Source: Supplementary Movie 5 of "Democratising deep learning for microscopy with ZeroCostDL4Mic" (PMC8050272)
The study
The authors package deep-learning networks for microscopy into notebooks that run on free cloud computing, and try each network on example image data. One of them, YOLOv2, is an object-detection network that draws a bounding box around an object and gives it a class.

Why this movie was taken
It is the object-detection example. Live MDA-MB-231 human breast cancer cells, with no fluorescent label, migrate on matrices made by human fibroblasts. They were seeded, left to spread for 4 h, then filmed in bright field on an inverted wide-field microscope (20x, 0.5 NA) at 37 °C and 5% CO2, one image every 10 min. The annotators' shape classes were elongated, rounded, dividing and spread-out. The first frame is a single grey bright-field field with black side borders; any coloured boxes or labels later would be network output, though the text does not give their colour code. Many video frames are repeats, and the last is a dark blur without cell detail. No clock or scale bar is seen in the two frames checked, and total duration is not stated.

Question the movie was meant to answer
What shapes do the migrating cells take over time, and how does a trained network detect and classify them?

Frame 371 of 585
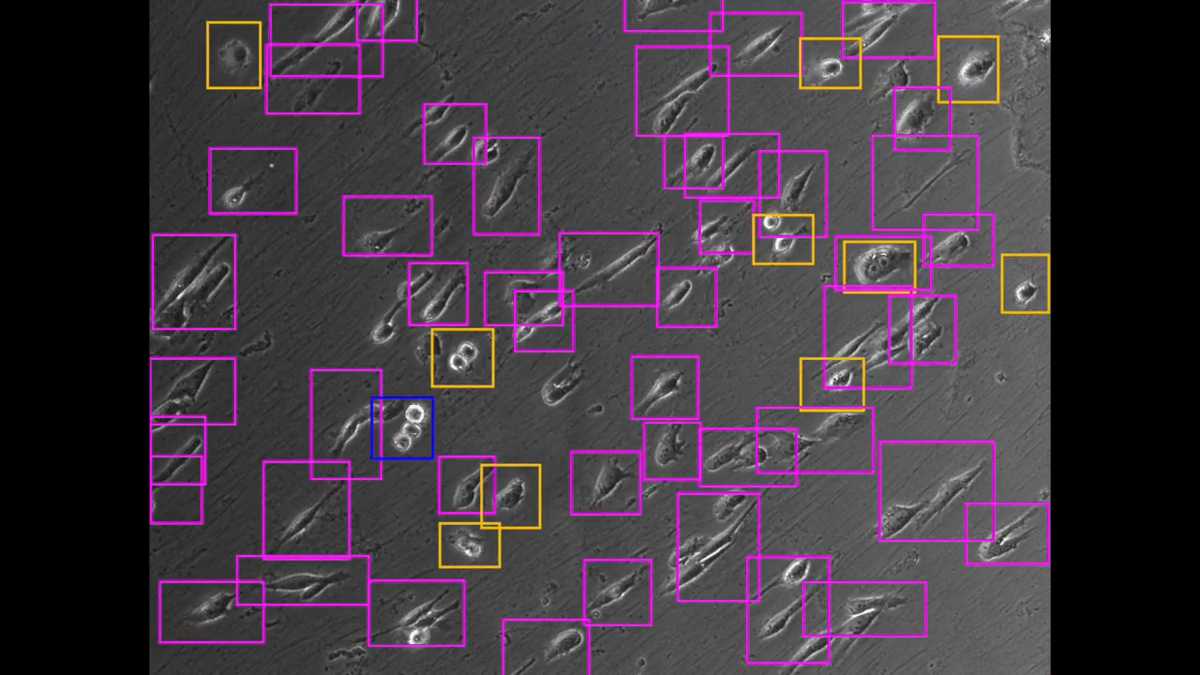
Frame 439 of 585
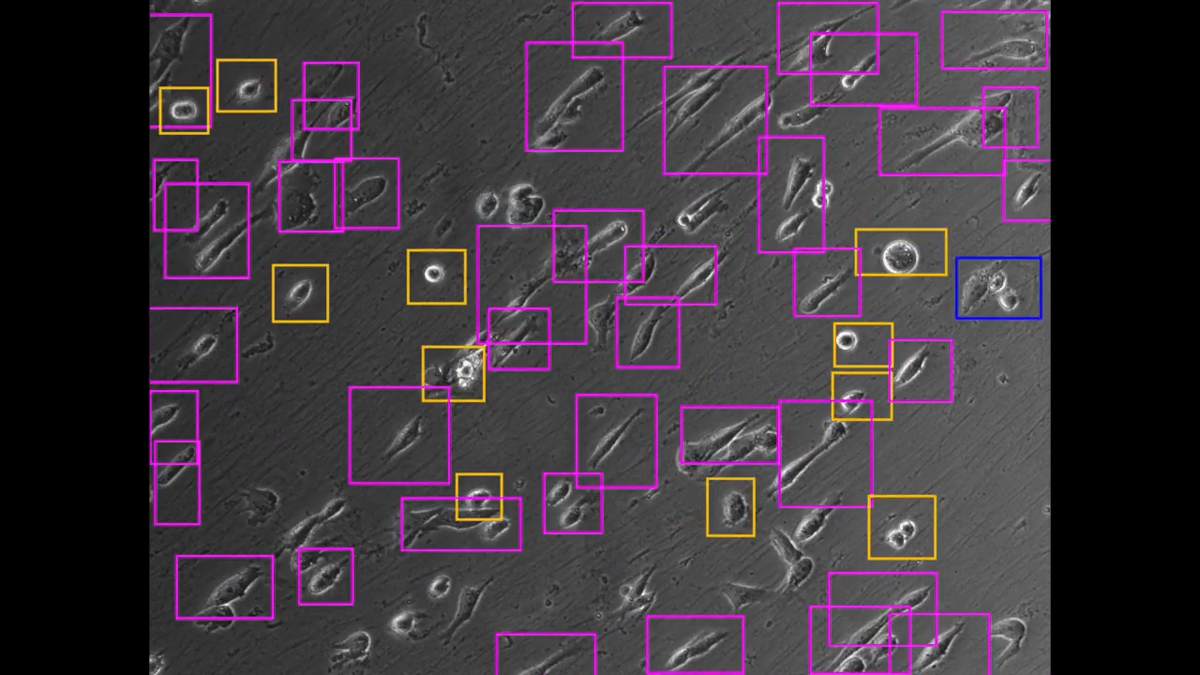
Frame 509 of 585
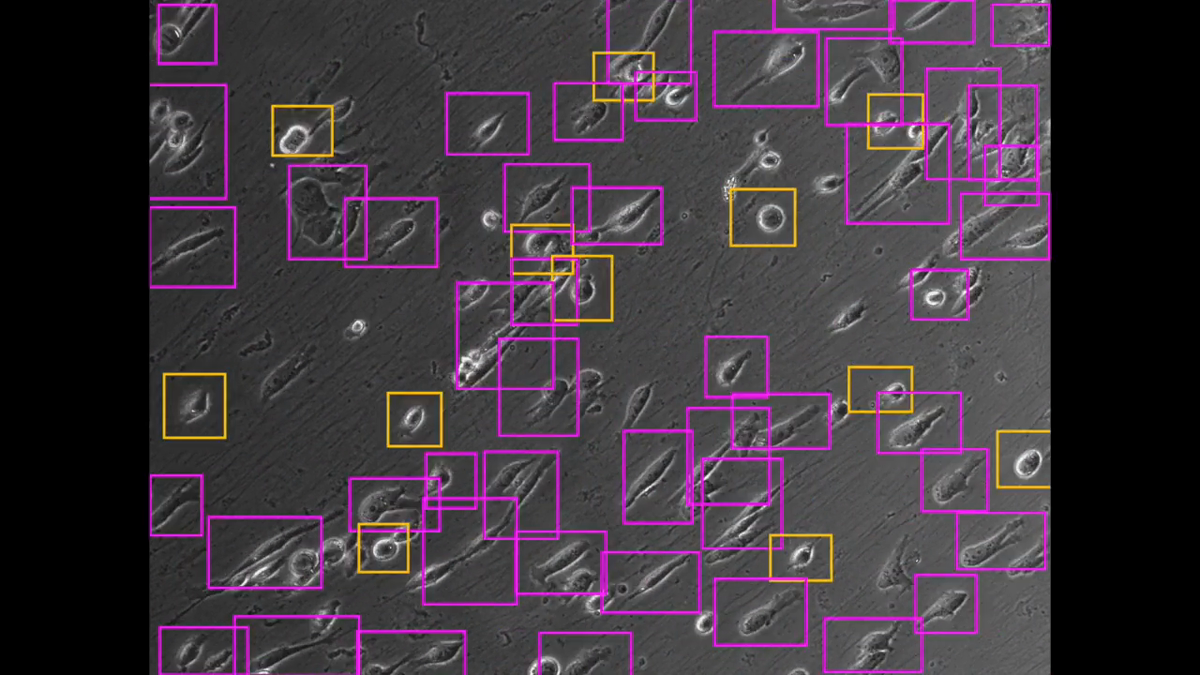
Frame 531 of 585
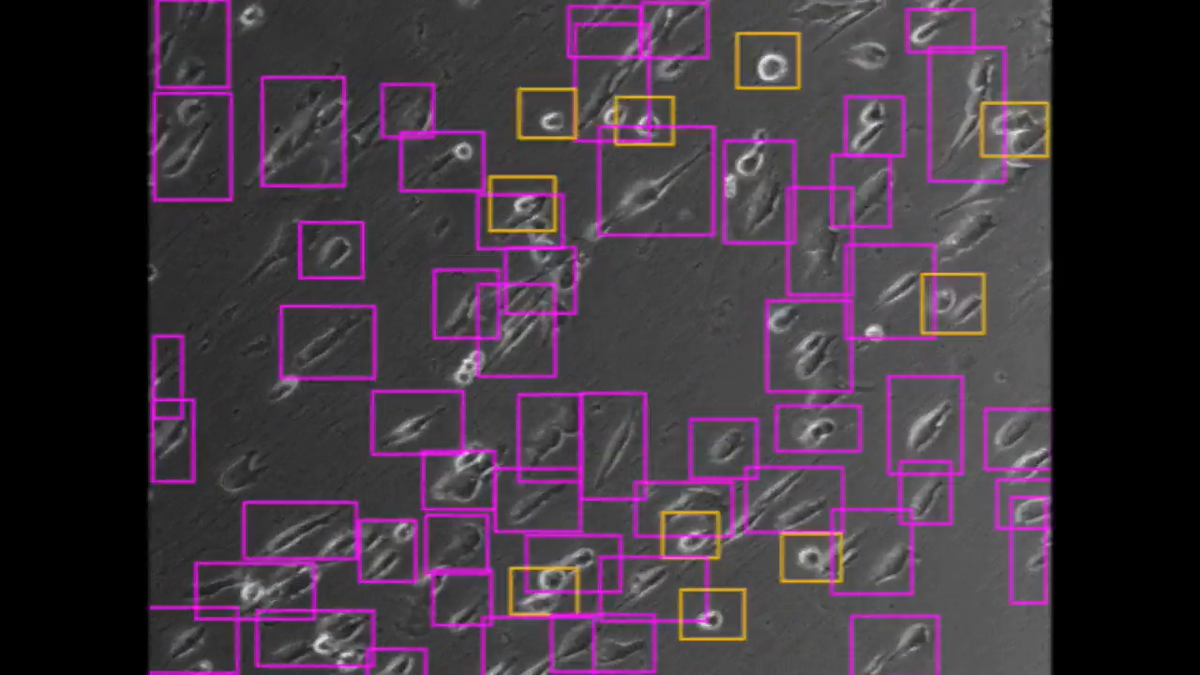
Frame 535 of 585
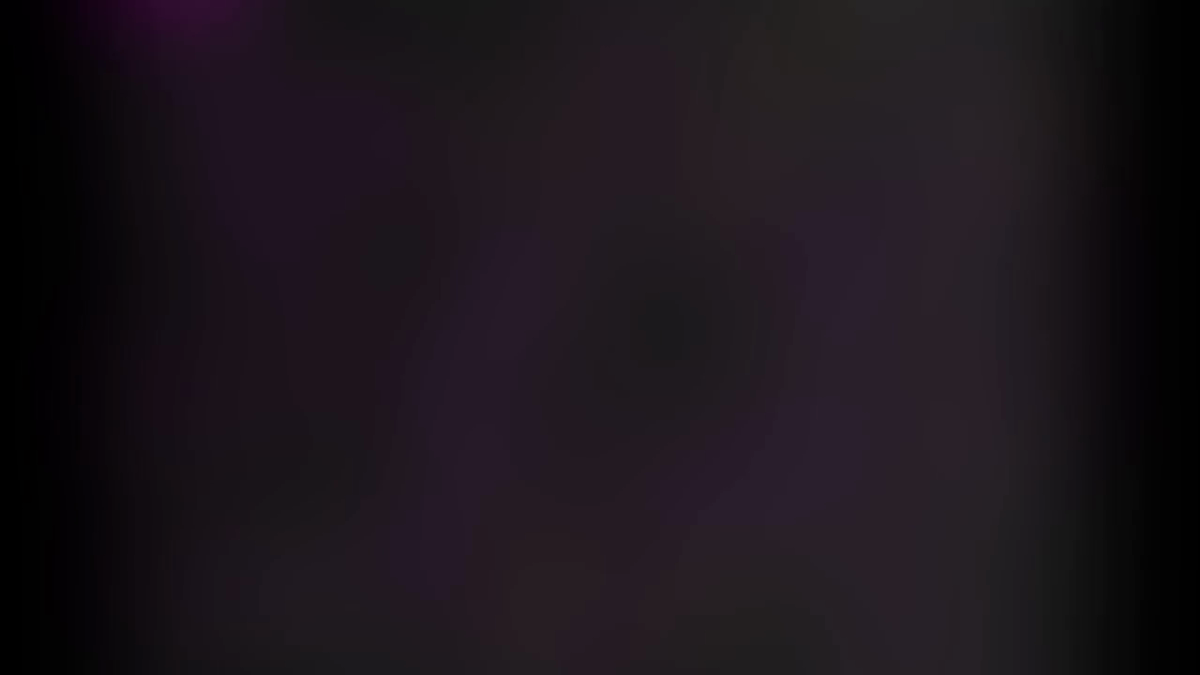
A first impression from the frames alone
One large cell is replaced by three similar round bodies, a probable tripolar division. Seen: by the notes, the broad cell contracts into a large sphere that becomes three touching round bodies in one recorded step. The trio is plain and unboxed at frame 489. Flat material follows at frames 504-509, and several flat cells by frame 519. The neighbouring spindle stays visible, so it did not supply the third body. Established: cancer cells with extra centrosomes can form multipolar spindles, but daughters often refuse or die. Inference: here cleavage seems to finish and all three products seem to respread. A bipolar division beside another round cell, or two divisions within one 10-min gap, is still possible.

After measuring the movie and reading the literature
One large cancer cell divides into three
In one event, a large, flat breast cancer cell rounds up, becomes three touching bodies in one recorded step, and flattens again, although soon only two separate cells can be made out, so it is not known whether all three survived as separate cells.

This is one event. Of five divisions examined, this one gave three bodies and four, picked by eye as controls, gave two. No rate follows from that. The movie has no DNA, centrosome or membrane label, so spindle poles, ploidy and nuclei per daughter are untested and cannot be tested here.

A broad, flat cell contracts at frames 471-473 and stays a single sphere for three recorded steps. In the next step, frames 485-489, three touching bodies lie where it was. Drift is about a pixel or less, so it is not a splice or a stage jump.

A third cell could have joined during the unseen gap. Every visible neighbour, including the touching spindle and a small round cell nearby, is still there in the trio step. Volume does not help. The three bodies sum to 0.74-0.99 of the mother, but four two-way divisions measured the same way scatter from 0.45 to 1.52, so I withdraw that argument. The case rests on place, timing and the neighbour census. Death is unlikely because the bodies flatten in the next step, although another three-body figure elsewhere did turn blebbed. Division into three is the best reading, at about 0.85. The mother is the largest of the five measured, which fits a polyploid cell but does not show it.

Two parts of the first account are not supported. The three bodies look unequal in three of four fit settings. And three lobes at 490-492 give way to two clear bodies by 508-512. At least two of the extra flat cells at frame 519 appear to be neighbours that moved in. Rejoining, incomplete cleavage and a hidden third cell cannot be told apart.

The source text read does not discuss this. Fig. 3b enlarges a three-body cluster and boxes it 'Dividing' by hand and by network, without comment. Figs 1, 8 and 9 show nothing like it. Here, the network left the trio unboxed.

The nearest paper opened films HeLa cells in bright field dividing three ways, mostly with living daughters, some of which re-fuse. Spontaneous tripolar mitosis with high survival is known in MCF10A, and extra centrosomes in MDA-MB-231. What is left is one unlabelled example in this cell line on this matrix. Interest is low: a known abnormal division, and a caution that three-body divisions can escape a shape classifier.

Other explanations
1) Two-way division beside an incoming cell, about 0.07. For: one unseen gap, and volume cannot exclude it. Against: 0 visible neighbours missing in the trio step. 2) Two successive divisions in one gap, about 0.01. Against: the neighbour stayed rounded for at least three steps before dividing. 3) Blebbing or death, about 0.05. For: another three-body figure (place 371) becomes blebbed within a few steps. Against: these bodies flatten at the next step. 4) Splice, duplicate or drift, about 0.02. Against: neighbours and matrix marks are continuous.

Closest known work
Nearest: PMC3382600 (passages opened). Bright-field HeLa: divisions into three or more daughters, majority viable, some re-fuse; under 1% unconfined, about half under strong confinement. Same sequence; other cell line, imposed confinement. PMC13325660 (passages opened): spontaneous multipolar mitosis in MCF10A at about 1-2%, mostly tripolar, 99.4% survival, frequent cytokinesis failure. PMC2289843 (passages opened): multipolar mitoses in WiT49, SW480, HEK293. PMC12121739 (passages opened): MDA-MB-231 has extra centrosomes about 35% of the time and more multipolar spindles when clustering genes are knocked down; no lineage like this in the passages read. PMC6721694 (passages opened): multipolar division of polyploid MGC-803 and MCF-7 cells, including controls. Left as new: one unlabelled example in MDA-MB-231 on fibroblast-made matrix.

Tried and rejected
Volume conservation as proof against a third cell: withdrawn, because four two-way controls scatter from 0.45 to 1.52. My first single control (0.50) had suggested that the method always loses volume; that was wrong. Third cell joining: neighbours followed from frame 467 to 500, none missing. Several flat daughters by frame 519: at least two of those cells appear to be incoming neighbours. Base rate: the ring search is too loose for a frequency. Of five other places followed, 516 and 444 are two-way, 220 and 508-left are clusters, 371 is an ambiguous trio that forms over two steps and looks blebbed, so a second three-way event is not ruled out. Runs 17, 22 and 28 failed or gave no output.

